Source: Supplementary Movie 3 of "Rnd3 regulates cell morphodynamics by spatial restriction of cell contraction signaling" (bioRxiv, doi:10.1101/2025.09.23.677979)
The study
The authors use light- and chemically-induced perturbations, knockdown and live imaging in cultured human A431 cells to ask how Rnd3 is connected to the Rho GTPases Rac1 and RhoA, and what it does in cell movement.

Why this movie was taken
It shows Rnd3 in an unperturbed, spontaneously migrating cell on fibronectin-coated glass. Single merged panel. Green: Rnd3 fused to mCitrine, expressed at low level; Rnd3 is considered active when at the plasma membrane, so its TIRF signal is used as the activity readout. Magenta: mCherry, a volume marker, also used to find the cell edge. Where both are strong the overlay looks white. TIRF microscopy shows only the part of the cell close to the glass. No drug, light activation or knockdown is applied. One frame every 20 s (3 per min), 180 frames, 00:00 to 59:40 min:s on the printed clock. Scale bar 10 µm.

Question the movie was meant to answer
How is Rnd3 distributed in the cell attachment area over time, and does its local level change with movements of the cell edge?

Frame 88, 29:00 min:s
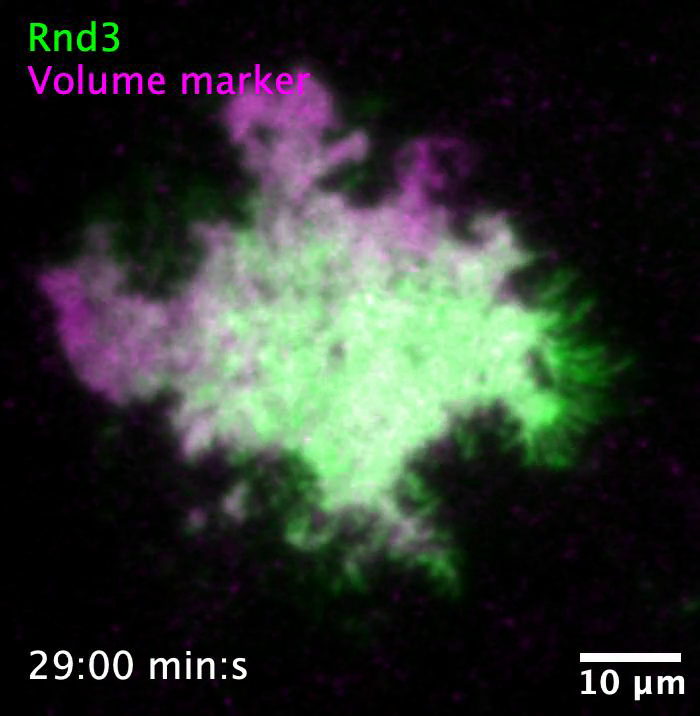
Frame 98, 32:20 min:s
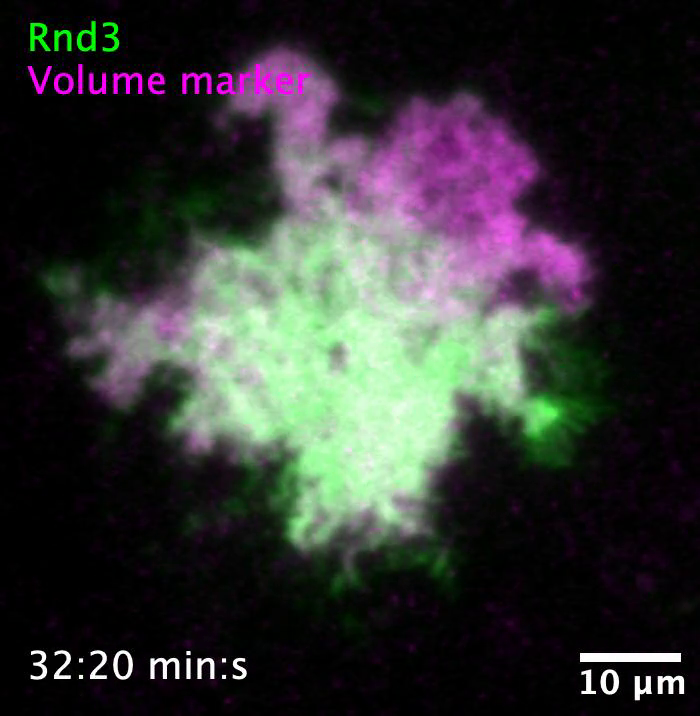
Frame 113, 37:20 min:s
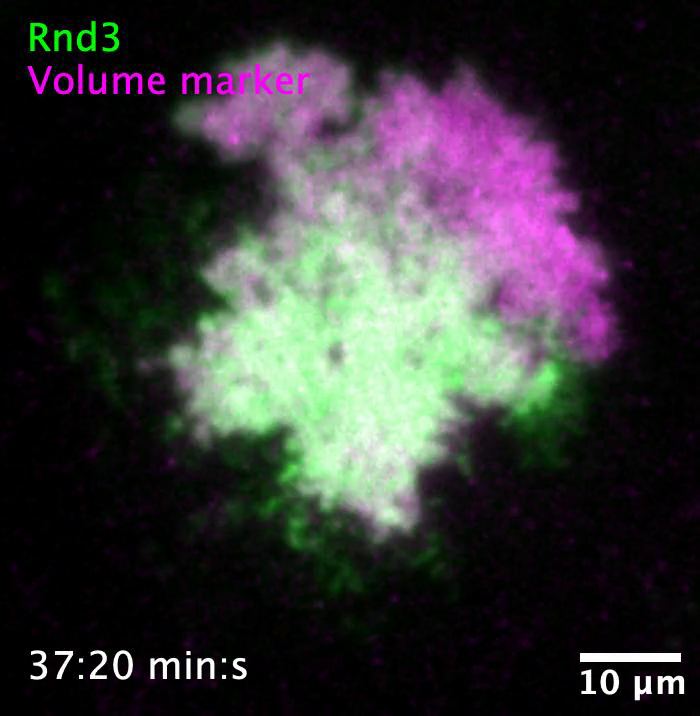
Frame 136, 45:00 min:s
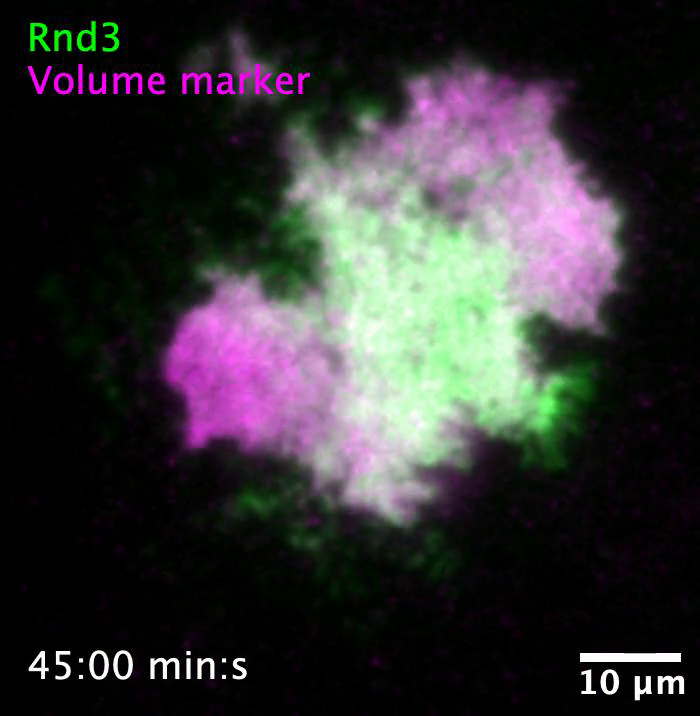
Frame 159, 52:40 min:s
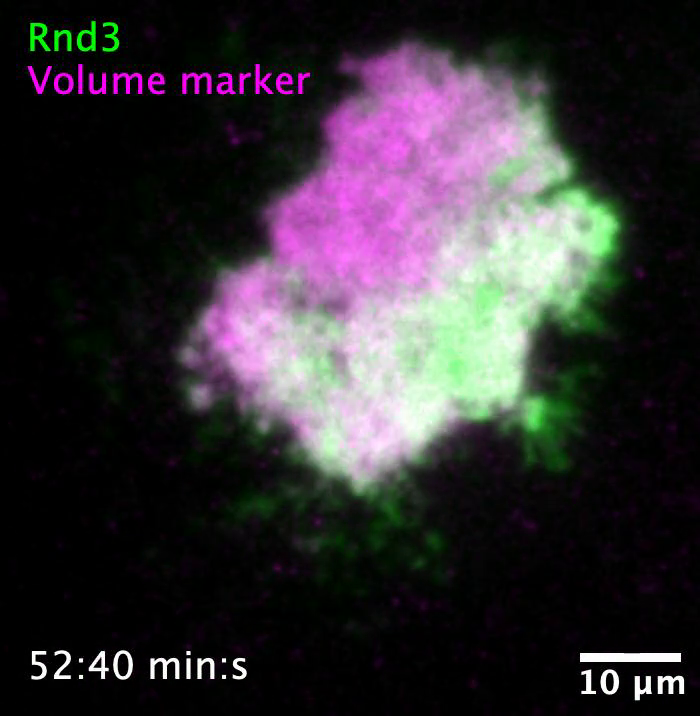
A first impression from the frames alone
Rnd3 leaves existing attached membrane as the edge turns from withdrawal to protrusion. Seen: a Rnd3-containing edge that had been drawing in becomes a strongly Rnd3-poor lobe over a few minutes. The volume marker stays bright, and no line dim in both markers crosses the area. Most of the cleared area existed before the outward movement, so slow delivery to new membrane or dilution by cytoplasm explains it poorly. Known: Rnd3 stays GTP-bound, so it is controlled by amount and location, and phosphorylation with 14-3-3 binding can extract it. Inference: a protrusion-linked signal, possibly Rac1, actively releases or removes membrane Rnd3. That would make Rnd3 a rapidly reset readout of edge state.

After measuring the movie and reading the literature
Rnd3 empties from old membrane as edge turns
In one event in one crawling cancer cell, as an edge stopped pulling in and began to push out, the protein Rnd3 drained within a few minutes from already attached membrane reaching more than 10 µm inward, although the edge itself advanced by only about 2 µm.

Two limits come first. The cause could not be tested in this cell, since no Rac, PAK or inert membrane marker was imaged with it. And the general test, whether edge advance predicts Rnd3 loss from old membrane, came out against a rule: r = -0.195 here, -0.269 in the mCitrine control and +0.123 in the second Rnd3 movie. Net advance accompanied 8 of 14 loss windows but also 6 of 12 gain windows, and 5 of 5 gain windows in Movie 5.

Rnd3 restrains RhoA and is always GTP-bound, so its presence at the membrane is read as its activity. The first reader reported that Rnd3 leaves already attached membrane as an edge turns from withdrawal to protrusion. For the stated event, 1 in 1 cell, the pixels confirm this.

The left edge drew in until frame 118, then advanced only 1.7 µm by frame 133. In a patch that never left the footprint, Rnd3 fell from 205 to 80 between frames 116 and 130 while the volume marker rose from 180 to 196. Loss began at frames 116-119 with a time constant near 2 min. It reached 71% at the edge and about 20% at 16 µm inward. About 131 µm2 of old membrane was cleared and 25 µm2 newly covered. Texture stayed in register within about 0.3 µm over 4 min in both channels, so a sliding fresh sheet is unlikely; the rising marker argues against lifting. Losses of this size were absent in the control and in Movie 5, where only weak loss was found.

The best explanation for this event is release by Rac1 through PAK, perhaps widened by diffusion. This is inferred. The source paper reports Rnd3 depletion in protrusions, including other lobes of this same cell (Fig. 2), shows that induced Rac1 lowers Rnd3 across attached membrane (Fig. 3), and that PAK inhibitors block it. Its discussion says Rac removes Rnd3 at the leading edge. Extraction by 14-3-3 is known for phosphorylated Rnd3; its use here is untested.

So the main claim and mechanism are in the paper. What is left is descriptive: start at the turn, and a reach of more than 10 µm behind an edge that moved 2 µm. The paper's lag of about 80 s is measured from maximal protrusion, a different reference point. An inert farnesylated marker and a Rac sensor in the same cell, over many turns, would decide it.

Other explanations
1. Fresh Rnd3-poor sheet or slow delivery to new membrane (about 5%). Against: continuous footprint, texture shifts of about 0.3 µm, fixed hole. One TIRF plane cannot exclude lipid renewal under a fixed adhesion pattern.
2. Lateral diffusion of Rnd3 into a sink confined to the moving edge (about 15%). For: graded loss and later half-times inward. Against: the outer 7 µm drops almost together. No diffusion constant was measured, so this is not excluded.
3. Membrane lifting, focus change or dilution by cytoplasm (about 3%). Against: the marker rises about 9%, and the mCitrine control shows no such ratio loss.
4. RhoA-ROCK extraction left over from the earlier withdrawal (about 7%). For: ROCK phosphorylation moves Rnd3 to the cytosol (PMC3690454), and loss starts as withdrawal ends. Against: the paper finds Rho inhibition weak and transient, and no Rnd3 reduction in retraction.
5. Bleaching or display scaling (about 2%). Against: the change is local and partly recovers.

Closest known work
Nearest: the source preprint 10.1101/2025.09.23.677979 (opened). Same cell, same protrusion-linked Rnd3 depletion, same Rac1 explanation extended to PAK. Left as new: only a description, in 1 event, of loss from membrane that was already attached, its reach of more than 10 µm inward, and its start at the turn.
PMC3690454 (opened): phosphorylated, farnesylated Rnd3 binds 14-3-3 and moves from membrane to cytosol. A possible chemical route; no edge dynamics in the passages read.
PMC10724141 (opened): in A431 cells Rac activity follows protrusion and Rho follows retraction; no Rnd3 in the returned passages.
PMC11378911 (abstract only): Rho absent in protrusions, driving ERM and myosin in retraction; other proteins.
PMC7380942 (abstract only): propagating Rho GTPase waves in migration; no Rnd3 in the text shown.
PMC3199247 (abstract only): front and tail membrane states with PTEN in Dictyostelium; other molecules.

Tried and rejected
Edge-advance rule in old membrane: r = -0.195 in Movie 3, -0.269 in the control, +0.123 in Movie 5, so not supported. Net advance near loss windows 8 of 14 and near gain windows 6 of 12; Movie 5 gains with advance 5 of 5: no discrimination. Front speed of 7.5 µm/min not used as a wave speed, since the outer 7 µm drop together and diffusion could give the rest. Boundary at frames 149-158 looked sharp by eye but is 9-11 µm wide and moves only about 1.5 µm. First Rac-patch measurement used the wrong colour channel; the corrected one does not discriminate. Duplicate frames, clipping, focus and bleaching do not explain the event.

